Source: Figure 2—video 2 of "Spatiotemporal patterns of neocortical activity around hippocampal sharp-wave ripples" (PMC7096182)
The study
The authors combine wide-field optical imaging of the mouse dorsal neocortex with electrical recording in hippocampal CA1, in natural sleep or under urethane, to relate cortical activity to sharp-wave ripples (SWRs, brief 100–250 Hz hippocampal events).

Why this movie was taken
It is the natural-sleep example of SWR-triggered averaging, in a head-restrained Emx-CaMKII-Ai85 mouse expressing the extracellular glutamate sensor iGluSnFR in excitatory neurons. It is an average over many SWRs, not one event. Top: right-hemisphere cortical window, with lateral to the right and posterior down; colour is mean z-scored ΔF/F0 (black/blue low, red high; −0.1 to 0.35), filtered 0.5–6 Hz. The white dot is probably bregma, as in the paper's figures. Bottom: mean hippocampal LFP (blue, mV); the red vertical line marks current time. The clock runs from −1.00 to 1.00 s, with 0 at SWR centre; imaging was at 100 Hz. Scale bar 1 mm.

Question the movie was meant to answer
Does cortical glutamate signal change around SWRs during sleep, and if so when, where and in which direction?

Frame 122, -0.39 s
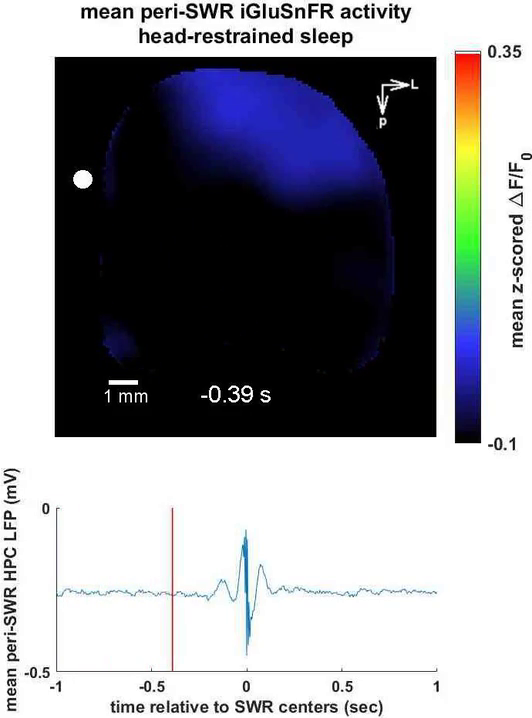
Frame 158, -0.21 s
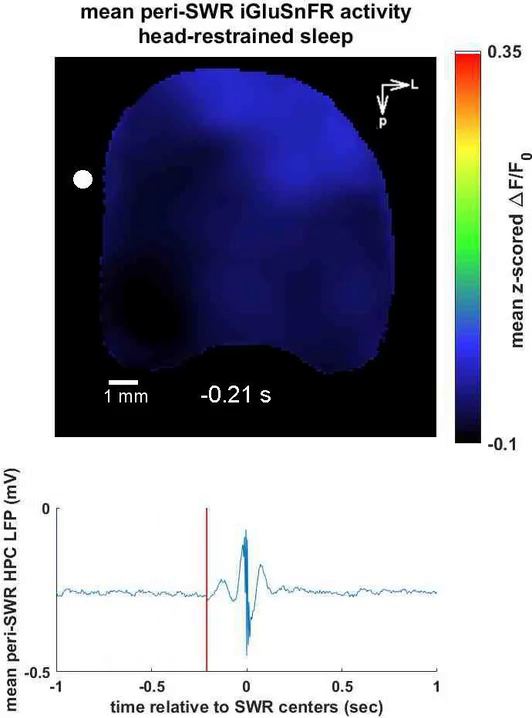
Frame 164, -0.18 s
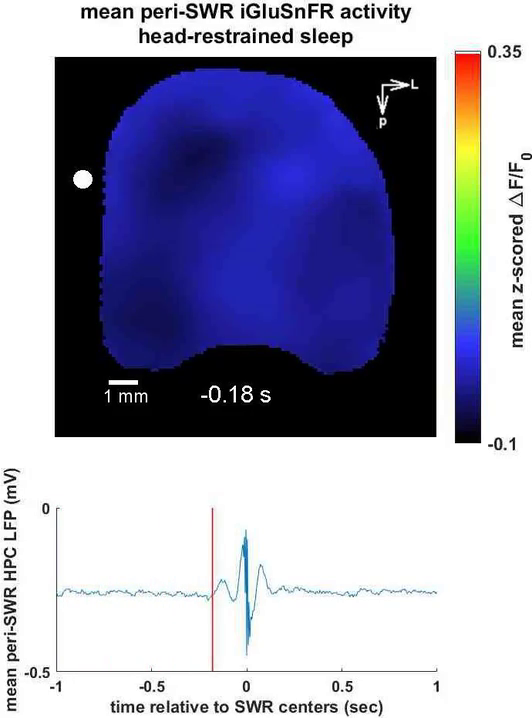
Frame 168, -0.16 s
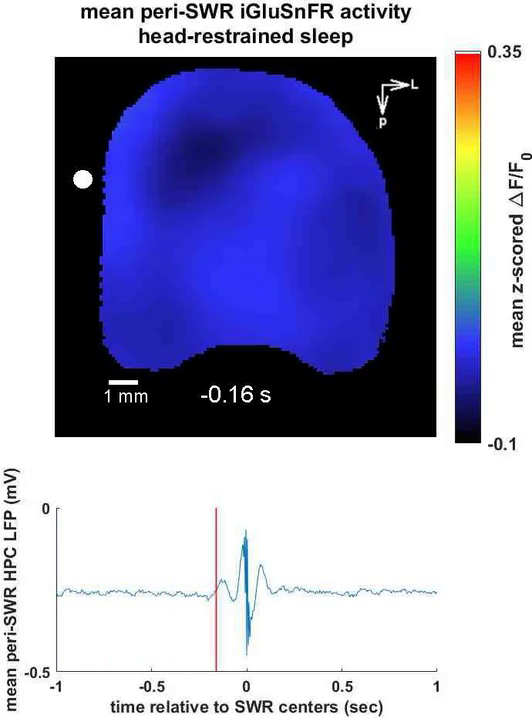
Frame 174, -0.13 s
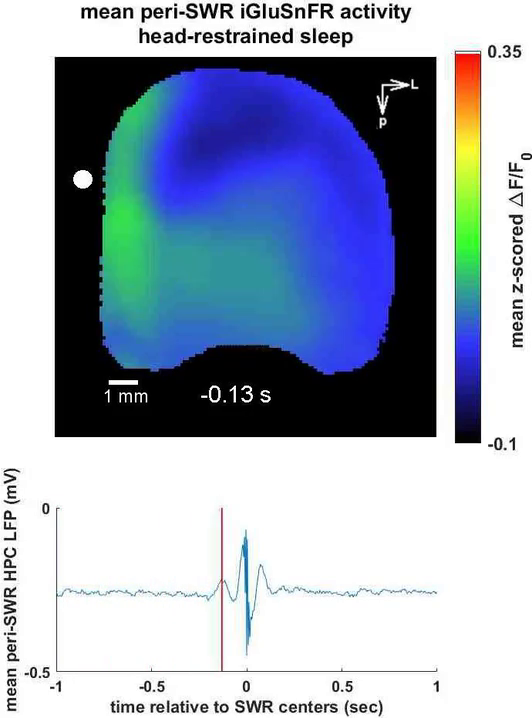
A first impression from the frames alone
One frontolateral territory reverses sign in nearly the same footprint: high in the pre-ripple dip, low during and after the ripple, high again at the end. Frames: the diagonal border of the elevated area at -0.37 to -0.26 s resembles the border of the depressed area at 0.14 to 0.31 s, and a frontal elevation returns from about 0.7 s. The frontal decline and the posterior rise begin close together, between -0.26 and -0.18 s. The adjacent anterior midline strip goes with the posterior group: it is at the floor in the dip and strongly active before the ripple. Inference: two opposed cortical groups, midline-parietal-sensory versus lateral frontal, may switch around ripples, rather than frontal cortex simply not responding. Blood-volume signals, z-scoring or a global-signal correction could also create opposition.

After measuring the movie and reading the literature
Frontolateral cortex responds weakly around ripples, not reversed
Around hippocampal ripples in one sleeping mouse, a frontolateral patch of cortex stays close to its baseline while the rest dips and then surges, so it looks bright during the dip and dark during the surge; a true switch of sign was found in only one of three comparable averaged movies.

Two deciding tests, shuffled ripple times and a haemodynamic reference, cannot be run from these files. What follows describes averaged movies from at least two mice; the cause is untested.

The first reader saw a frontolateral patch bright in the pre-ripple dip and dark during and after the ripple, and proposed two opposed cortical groups. The patch is real. Its bright and dark versions overlap almost completely (Dice 0.92, chance 0.20), and the anterior midline strip behaves like posterior cortex.

In this movie the reversal is mostly contrast. Converted back to numbers, the patch averages -0.019 in the dip and -0.022 at 0.20 s, while retrosplenial cortex goes from the -0.1 floor to 0.32. Near-zero looks bright beside the floor and dark beside activated cortex. One shared time course with non-negative regional gain gives the same match by construction, so the match is no evidence for opposition.

Inside the patch a smaller change exists. The strongest spots go from about zero in the dip to about -0.05 after the ripple and +0.05 at the end, about one to two published standard errors each.

The contrast repeats in the other three peri-ripple movies. A true sign change of the inner core, high in the dip and low later, appears in 1 of 3 movies measured alike: the voltage-dye mouse. Several measurements favour opposition. The inner core is below zero while the rest is raised in all three late windows, though its pixels were chosen as low. Frontal-retrosplenial correlation is -0.48 in voltage dye and -0.41 around bundled ripples. The patch is flat only in sleep; elsewhere its range is nearly half that of the rest.

Other measurements go against it: correlation is -0.07 around single ripples and +0.29 in spontaneous activity. In the sleep mouse under urethane the patch rises with the rest, earlier and more weakly (r +0.57, peak -0.13 s), which suggests low gain plus a phase lead.

No global-signal regression or haemodynamic correction was found in the Methods read. Two different indicators share the layout, but a 0.05 residue could still be blood.

The paper contains the main result: montage and forelimb trace, weakest mean somatomotor modulation over 14 mice, a similar area left out of the timing map as too weakly activated, and a stated dichotomy. Its LFP shows M1 and M2 activated, which limits the anatomical reading. Kaplan and colleagues report a related macaque difference. Several figure supplements were not opened.

Judgement: a published gradient in response strength (65%); weak true suppression about 15%.

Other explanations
1. Weak but real opposed frontal suppression: about 15%. For: true sign change in VSD (inner core +0.068 early, -0.050 around the ripple, rest -0.095 to +0.248); VSD frontal seed correlates -0.48 with retrosplenial, -0.52 with V1, -0.51 with lateral; bundled VSD -0.41, -0.38, -0.29; inner-core traces of the sleep and VSD mice correlate 0.69 (few independent samples). Against: the VSD minimum (-0.090 at 0.23 s) comes as the rest also falls; single ripples -0.07, spontaneous VSD +0.29; the sleep mouse under urethane gives patch-rest r +0.57, inner core +0.29.

2. Phase shift or averaging of differently directed waves: about 15%. For: the urethane iGluSnFR patch peaks at 0.227 at -0.13 s, others at -0.01 to -0.04 s, best correlation 0.84 with frontal leading by 0.11 s. An early peak also explains its fall while the rest still rises. The Discussion describes two opposite wave directions. Against: no comparable lead in sleep (best positive 0.28, at the edge of the lags tried).

3. Processing or haemodynamics as the main cause: about 5%. Methods describe SVD denoising, local detrending, band-pass and per-pixel shuffle z-scoring, with no global-signal regression or haemodynamic correction found. Voltage dye (red) and iGluSnFR (blue) share the layout, which makes blood absorption less likely as its source. The 0.05 frontal residue is not protected by this.

4. Display: the black floor exaggerates the frontal 'elevation' in the dip; a contributor to appearance, not a full account.

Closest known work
Nearest: PMC7096182 (source, opened): same contrast and gradient in 14 mice. Left over: only the inner core's small fall, not tested there or here.
PMC4791429 (Kaplan 2016, passages read): in macaque 1, default-mode activity rises after ripples and exceeds ventral somatomotor activity, which does not differ between event types; same kind of dichotomy, but slow BOLD and no frontal sign reversal in the passages read.
PMC9876570 (passages read): same group, awake mice; voltage mostly down and glutamate up after ripples; no frontal-posterior switch in the passages read.
PMC3898840 (abstract opening only, not opened): anteroposterior slow-wave propagation coordinates ripple timing.
PMC7007963 (abstract opening only, not opened): pre-ripple retrosplenial activation in sleep.

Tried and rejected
A seed from the brightest half of the -0.35 s map was too broad and was dropped. Lag correlations at the +/-0.30 s limits (e.g. -0.75 in sleep) are edge values and not interpreted. Inner-core values are biased by selecting low pixels. Correlations of smooth averages have few independent samples. The rank-one rebuild is a demonstration by construction, not a test against opposition. Spontaneous VSD used every third frame, with colour error 11.5 RGB units and 10.7% on the floor; only its positive sign is used. Shuffled-ripple and haemodynamic tests cannot be run from the files.

